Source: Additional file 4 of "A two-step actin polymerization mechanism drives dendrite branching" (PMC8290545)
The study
The authors film the PVD neuron in living C. elegans larvae, in wild type and in mutants of actin regulators, to examine how its dendrites develop. The mature arbor has a primary dendrite along the length of the worm and successive orders of roughly orthogonal branches (secondary, tertiary, quaternary).

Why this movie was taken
It is the wide-field wild-type recording, for comparison with a mutant filmed the same way. The worm is at the third larval stage (L3), anaesthetised with levamisole under an agarose pad. The single grey channel is myristoylated GFP, a membrane marker of PVD shape driven by a PVD promoter. Each frame is a maximum projection of a spinning-disk confocal stack (per the methods, 12 planes 0.75 µm apart), one every 90 s; the printed clock runs from 00:00:00 to 01:06:00 (h:min:s). Scale bar 10 µm. White and magenta arrowheads were added by the authors to point out regions of interest; the magenta one marks a secondary dendrite.

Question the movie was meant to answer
How do the PVD dendrites of a wild-type larva change in length and shape over about an hour, and where?

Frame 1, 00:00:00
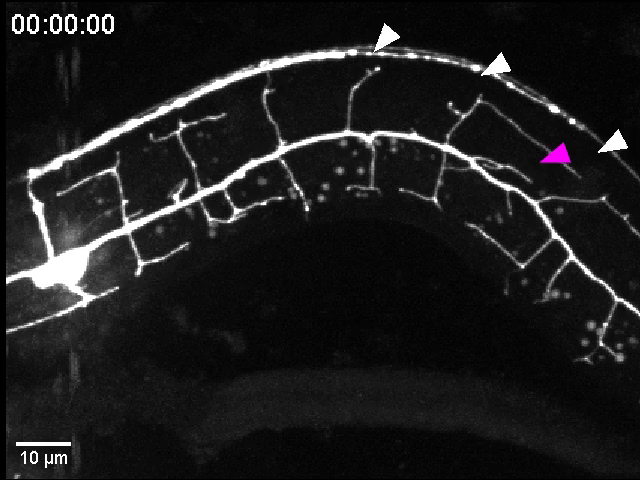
PVD is a sensory neuron whose dendrites grow along the skin (hypodermis), where they detect harsh touch, among other stimuli; only its finest, quaternary branches are sandwiched between skin and body-wall muscle (PMC5079751). The thick primary dendrite runs from the cell body along the worm. A separate process leaves the cell body for the outer edge of the bend and continues as a bright, beaded cable, most likely the axon in the ventral nerve cord. That would make the outer edge ventral.

From other work, secondary dendrites extend dorsally and ventrally, then turn at the muscle border, where skin-derived SAX-7/MNR-1 and muscle-derived LECT-2 engage the dendritic receptor DMA-1 (PMC5079751). HPO-30 links this complex to actin assembly (PMC10411975), and tertiaries that touch a sister normally retract (PMC6605669). The membrane marker will show the balance of extension and retraction, but not actin itself.

Here the arbor is half built, as expected for L3. Many secondaries already end in L- or T-shaped tertiaries, yet most neighbouring tertiaries are still separated by gaps. Near the magenta arrowhead, a process about 11 µm long leaves the primary but still runs along it, perhaps a secondary that has not yet turned outward. Short twigs elsewhere may be new branches or retracting ones; one frame cannot tell. Quaternary branches are nearly absent. The small round spots are probably autofluorescent gut granules. The open stretches between tertiary tips are where growth and contact can now be tested.

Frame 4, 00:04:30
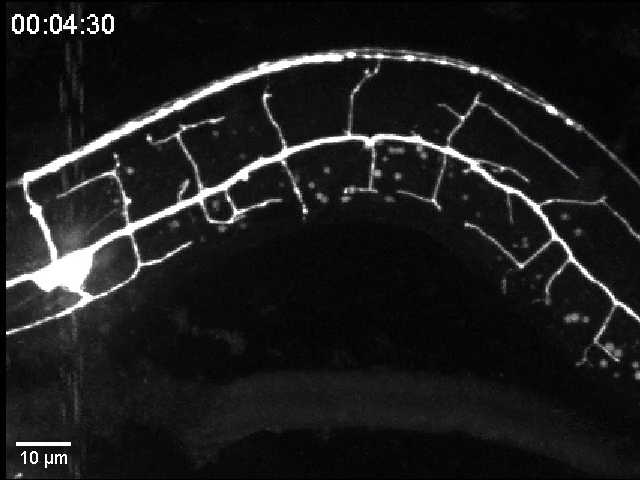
PVD is remodelling at fine tips while its larger branches hold still. Beside the cell body, the dorsal branch from the soma and its neighbour have met: the gap closed within the first 90 s and they now form a continuous arc. Contact normally triggers retraction between sister dendrites, but neither has withdrawn in the following 3 min. Retraction may be delayed, or the tips may only overlap in this projection.

Near the magenta-marked region, a fine process reaching the adjacent dorsal secondary withdrew by about 3 µm, mostly in the first 90 s. This fits contact-induced retraction, though the contact itself is unproven. On the ventral side, the secondary at the bend lengthens its terminal twig by 1–2 µm and now reaches the nerve cord; the thin extension of the secondary before it is fainter but still in place. Growth and loss therefore occur together, probably through local changes in actin assembly and adhesion. The long ventral tertiary barely changed, so empty territory alone does not guarantee steady growth.

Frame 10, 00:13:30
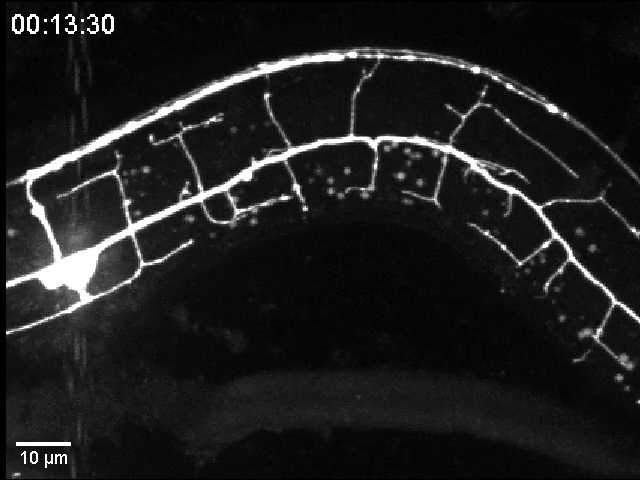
PVD keeps adding and withdrawing membrane at its tips while the branch framework holds still. The dorsal tertiary beyond the loop has grown about 1.5 µm and stops just short of, or touches, the next secondary. Beyond the bend, where a fine process had withdrawn from the adjacent dorsal secondary, the primary puts out a dorsal twig of about 2 µm by 13:30. A site of retreat can therefore grow again, which suggests that tips repeatedly sample the same space.

Beside the soma, a faint, filopodium-like process about 7–8 µm long survived until about 7:30, shrank to a stub by 9:00, then almost vanished. This abrupt loss probably reflects failed adhesion or actin collapse. It came without visible contact with a sister, so contact is not needed to explain every retraction; in other PVD work, ligand contact is what protects branches from retracting (PMC13246438). Farther along, a short dorsal branch of the primary grew a side arm of 2–3 µm at 10:30–12:00 and had largely lost it by 13:30.

The dorsal arc beside the soma remains continuous about 12 min after closing, making delayed retraction less likely. Stable contact, overlap or dendrite fusion, which PVD tertiaries can undergo after injury (PMC8989329), could explain it; membrane GFP cannot distinguish them.

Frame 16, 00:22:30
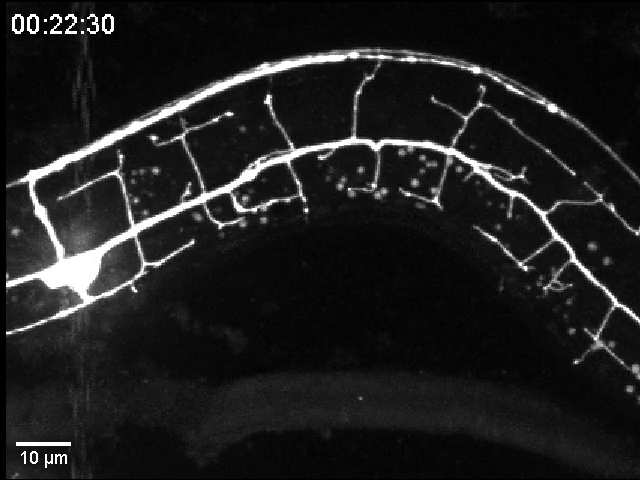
PVD is breaking one sister contact, making another and adding membrane at scattered tips. The dorsal loop, where two neighbouring secondaries had seemed joined, opens between 16:30 and 19:30. The freed process then runs as a short separate tertiary beside its neighbour. This fits contact-dependent repulsion, although separation of merely overlapping branches is also possible. The dorsal tertiary beyond the loop meets or overlaps the next secondary by 19:30 and still looks joined, and the arc beside the soma stays continuous, so apparent contacts do not all share one fate.

Growth is local and comes in bursts. The ventral tertiary that points back toward the bend lengthens from about 4 to 7 µm by 18:00, then nearly stalls. A twig of about 2 µm emerges dorsally from the soma-side arc, possibly an early quaternary, and another appears on the primary. Beyond the bend, a dorsal secondary builds a tangled terminal tuft, and the process beside the magenta-marked region forks at its tip. Brief actin assembly stabilised by adhesion could explain such bursts. The long ventral tertiary still barely advances, but by 19:30 the branch facing it has sprouted a process of about 3 µm, leaving a gap of about 2 µm at 22:30. Tips within one neuron thus behave independently.

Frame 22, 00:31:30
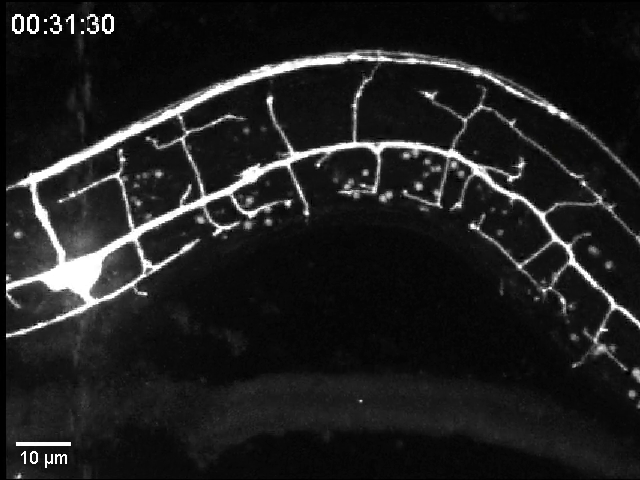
PVD is now testing contacts between sister branches, with opposite outcomes. A ventral twig on the primary surges between 25:30 and 27:00, reaches or overlaps the adjacent secondary at about 6 µm by 28:30, then shortens to about 4 µm by 31:30. This order is what contact-induced retraction predicts, although touch cannot be confirmed in a projection. The dorsal tertiary beyond the loop, joined to the next secondary until about 25:30, backs away to a gap of about 2 µm. The dorsal loop itself rejoins at 25:30–27:00, then parts again by 30:00.

Other gaps close. The long ventral tertiary meets the process grown from the facing branch by about 24:00, loosens at 27:00 and looks continuous by 31:30; the facing branch did most of the growing. By 24:00 the tangled dorsal tuft has resolved into a tertiary-like process meeting the adjacent branch.

Beside the magenta-marked region, the process along the primary turns a new arm of 4–5 µm ventrally at 24:00, away from the shaft and toward the long tertiary, and drops its old tip. Elsewhere, a dorsal twig of the primary lengthens to about 6 µm, a shorter ventral one appears, and an older dorsal twig shrinks to a stub. Such overproduction and pruning probably lets skin-derived guidance and sister contact select which branches persist.

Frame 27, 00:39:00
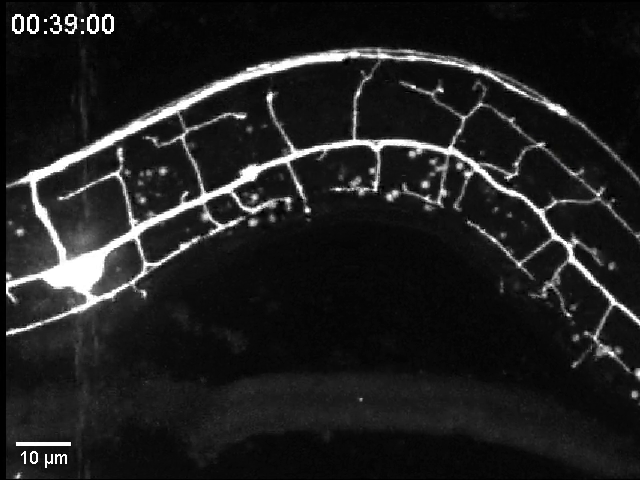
PVD is turning one wandering process into a stable-looking branch while a dorsal contact fails. Beside the magenta-marked region, the arm that had turned away from the primary extends about 3 µm in the 90 s to 33:00, meets or overlaps the long ventral tertiary, and still looks continuous at 39:00. It began by running along the shaft, so a secondary apparently can reach the tertiary line by an indirect route; here it arrives at a tertiary that already exists.

Dorsally near the soma, the tertiary extending the soma-side arc crosses a gap of 3–4 µm, meets or overlaps the branch from the next secondary at about 34:30 and still looks continuous at 39:00. By contrast, the tertiary-like process that had resolved from the dorsal tuft is separated from its neighbour by a gap of about 2 µm, and the facing tip is tangled again. That fits contact-induced retraction followed by renewed probing, though projected overlap remains possible.

The ventral tertiary pointing back toward the bend advances about 4 µm into open territory and carries a short side twig, perhaps an early quaternary. The ventral twig near the soma that had touched a secondary at 28:30 keeps shortening, to 2–3 µm. The neuron probably gains coverage by keeping some of many tip excursions.

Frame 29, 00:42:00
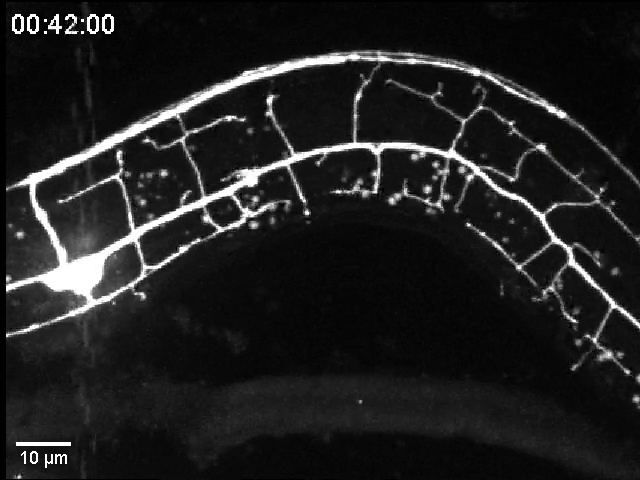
PVD is closing another gap between dorsal branches while starting a new branch from its primary. The soma-side tertiary, about 2 µm short of the next hooked branch at 39:00, meets or overlaps it between 40:30 and 42:00. This is the dorsal loop that had opened, rejoined and parted again by 30:00, so neighbours retest the same gap after separating. Whether this contact persists or triggers another withdrawal is still open. Farther along, the tertiary facing the dorsal tuft narrows its gap from about 2 µm to under 1 µm, without a clear link.

On the primary, a bulge enlarges by 40:30; by 42:00 a thin process about 4–5 µm long runs from it toward the soma, close along the ventral side of the shaft. Local membrane delivery and actin assembly probably power such an outburst. Its course suggests it has not yet committed to a secondary path.

The free ventral tertiary keeps advancing toward the bend, by about 2.5 µm, and keeps its side twig, showing sustained growth in open territory; about 3 µm now separates it from the bend secondary.

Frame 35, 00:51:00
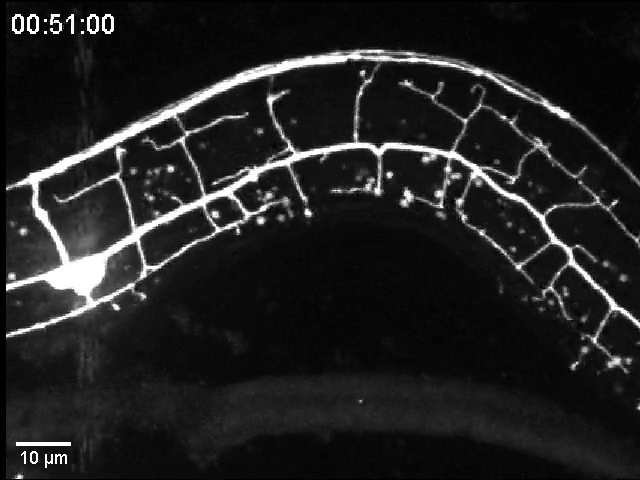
PVD is redistributing membrane along its primary dendrite while one advancing tip reverses at the edge of a sister branch. The bulge on the shaft shrinks after about 46:30. By 51:00, thin processes run from its site along the ventral side of the shaft, toward the soma and to the base of the next ventral secondary. The bulge probably supplied membrane for this growth, though unravelling of a folded process could look the same. Neither arm has turned outward as a secondary.

The free ventral tertiary, earlier an example of sustained growth, sends a faint tip to within about 1 µm of the bend secondary at 43:30, perhaps touching it. By 45:00 it has pulled back about 2 µm, while the secondary puts out a short twig toward it, and it loses about 2 µm more by 51:00. This order fits sister repulsion at or near contact better than a retreat without a neighbour, but touch itself is not resolved.

Dorsally, beyond the bend, a branch from the primary meets or overlaps the facing tertiary between 46:30 and 48:00, closing a gap of about 3 µm. They still look continuous at 51:00, as does the loop closed by 42:00. The ventral twig near the soma is a stub by 45:00, and a new twig of about 4 µm sprouts near its base by 51:00. A ventral secondary before the bend also lengthens a side twig to 3–4 µm, possibly a new tertiary.

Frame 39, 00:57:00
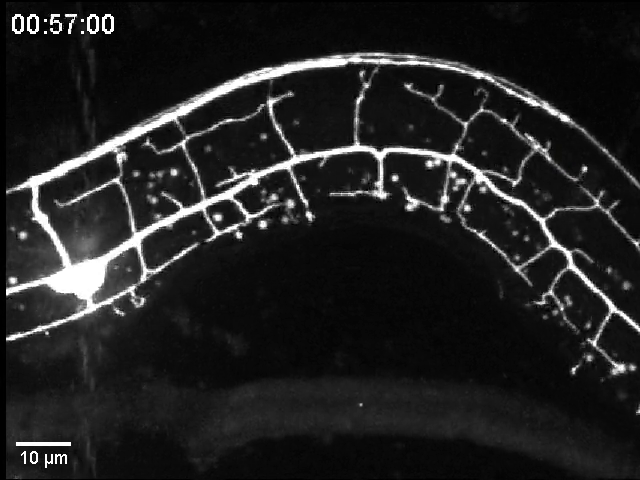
PVD is extending one ventral tertiary to its neighbour while giving up an older dorsal link. The ventral tertiary adds 3–4 µm, mostly before 54:00, then bends at its tip and meets or overlaps the next secondary by 57:00. It is too soon to see whether contact triggers withdrawal.

Dorsally, near the soma, the link between the first two secondaries, made at about 34:30, opens by 55:30, leaving a gap of 1–2 µm. Around 20 min of apparent contact therefore did not make it permanent. That argues against fusion here and fits delayed repulsion, lost adhesion, or separation of overlapping tips.

The process beside the shaft also turns back. Its soma-ward arm reaches the base of a ventral secondary at 52:30, about 9 µm from the bulge, and is about 2 µm short of it again by 54:00, as expected if contact repels it. Its other arm, toward the next ventral secondary, is largely gone by 54:00. A fine twig turns ventrally from it, peaks at 3–4 µm at 54:00, then shrinks to a stub without visible sister contact, probably because adhesion or actin support failed.

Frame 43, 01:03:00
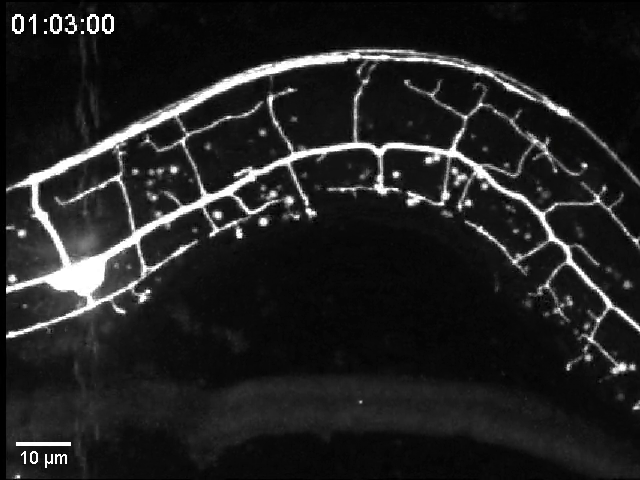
PVD is letting go of several sister contacts at once, though traced dendrite length does not clearly fall. The ventral tertiary near the soma that reached the next secondary by 57:00 still looks joined at 58:30 but is separated by 1–2 µm at 01:00:00, the delay expected of contact-induced retraction. Beyond the bend, the long ventral tertiary, seemingly continuous from 31:30 and then loosely joined, is clearly parted by 01:03:00 with a gap of about 2 µm and a hooked tip turned ventrally. Dorsally beyond the bend, the branch from the primary and the tertiary it had met by 48:00 separate at 01:00:00, leaving about 2 µm between them.

Links that lasted a few minutes, about 12 min and about half an hour therefore fail together, arguing against fusion at these sites. Sister repulsion, lost adhesion or separation of overlapping tips could explain them. The secondary near the magenta-marked region stays linked to the long ventral tertiary.

The process beside the shaft shortens further, to under 4 µm. Growth continues locally: a dorsal tertiary at the bend extends an arm by about 2 µm toward its neighbour, nearly closing that gap.

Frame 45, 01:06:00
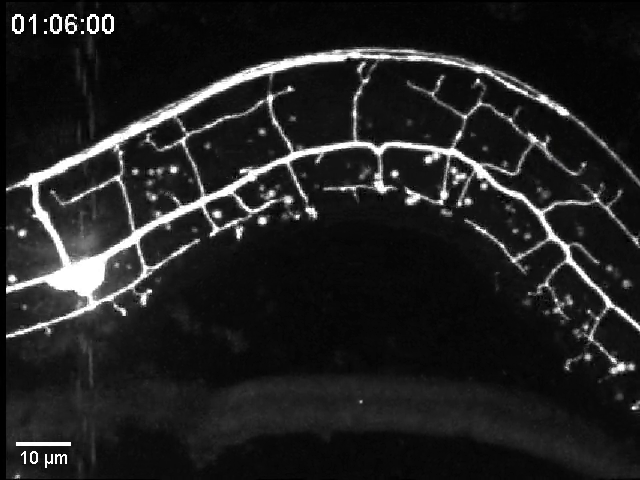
PVD is rejoining one lost sister contact while most of the others stay open. One of the recently opened ventral tertiaries, about 1 µm short of the last secondary before the bend at 01:03:00, meets or overlaps it again by 01:06:00. Withdrawal therefore did not bar the tip from retesting the same gap, as seen earlier in the dorsal loop. The film ends too soon to show whether this contact lasts. The dorsal soma-side gap that opened by 55:30 remains open, as do the long ventral and dorsal gaps beyond the bend.

The dorsal tertiary at the bend lengthens a twig away from the primary from a nub to about 2 µm by 01:04:30, possibly an early quaternary. Nearer the soma, a ventral tertiary's hooked free tip extends 1–2 µm, while beyond the bend a fine side twig on a ventral tertiary disappears.

Over the hour, the primary and most secondary shafts held still while tertiary tips and small twigs did most of the growing and retracting. Local actin assembly, adhesion and sister repulsion probably set that balance.

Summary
PVD builds its sensory arbor by trial and error: tips extend along the skin, and only some excursions last. From other work, skin- and muscle-derived cues act through DMA-1 and HPO-30 (PMC5079751, PMC10411975), while contact between sister dendrites triggers retraction (PMC6605669); membrane GFP shows only the outcome. The primary and most secondary shafts held still for 66 min.

Beside the soma, two dorsal branches met within 90 s and still look joined at 01:06:00. Near the magenta arrowhead, a process that first ran along the primary turned ventrally at 00:24:00, met the long ventral tertiary at about 00:33:00 and stayed linked to the end. Other apparent contacts failed: a dorsal loop opened by 00:19:30, touched again at 00:25:30–00:27:00, parted and closed by 00:42:00; a soma-side link made at about 00:34:30 opened by 00:55:30. A ventral tertiary reached its neighbour by 00:57:00, was separated by 01:00:00 and rejoined by 01:06:00. Beyond the bend, a long ventral and a dorsal link also parted near the end.

A free ventral tertiary grew from about 3 µm to about 16 µm by 00:42:00, came within about 1 µm of the bend secondary at 00:43:30, then pulled back. Probably actin assembly, adhesion and sister repulsion set this balance.

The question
Wild-type PVD dendrites both lengthen and shorten, typically by 2–4 µm within minutes, mainly at tertiary tips and small twigs. Despite the losses, traced dendrite length rises by roughly a quarter over the film, an approximate figure because granules interfere. Processes on the primary also reorganise, and some last, as the one near the magenta arrowhead shows. Comparing 00:00:00, 00:22:30 and 00:39:00 shows net growth and twig addition; 00:57:00 and 01:06:00 show late loss of links alongside persistent ones. The *gex-3* mutant filmed the same way has a far sparser arbor.

The movie answers how and where clearly, for one anaesthetised larva. It answers only partly whether contact causes retraction. Several tips reach or nearly reach a sister and then withdraw within minutes, but projections cannot separate touch from overlap, and some tips, such as the filopodium-like process beside the soma, withdraw with no visible sister contact. Actin's role is untested.

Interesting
1. Apparent contacts have unequal fates. The soma-side arc lasts about 65 min and the link near the magenta arrowhead over 30 min to the end, while others last minutes or open after about 10–30 min. The arc could be fusion, for example by EFF-1, or stable adhesion. I am confident of the difference, but not the cause. Test: photoactivate cytoplasmic GFP on one side, and film *eff-1* mutants.

2. One stretch of primary repeatedly makes processes that hug its shaft. They are visible at 00:22:30, a bulge occupies the site at 00:39:00, and processes return by 00:42:00. The bulge may therefore store membrane from a collapsed process as well as supply new growth. Confidence is moderate. Test: image actin and membrane-trafficking markers there.

3. Short twigs pointing away from the primary accumulate on tertiaries between 00:00:00 and 01:06:00, while tertiary gaps remain. Quaternary growth may thus begin before tertiaries finish tiling. Confidence is moderate, since twigs can vanish. Test: follow them into L4 with labelled SAX-7.

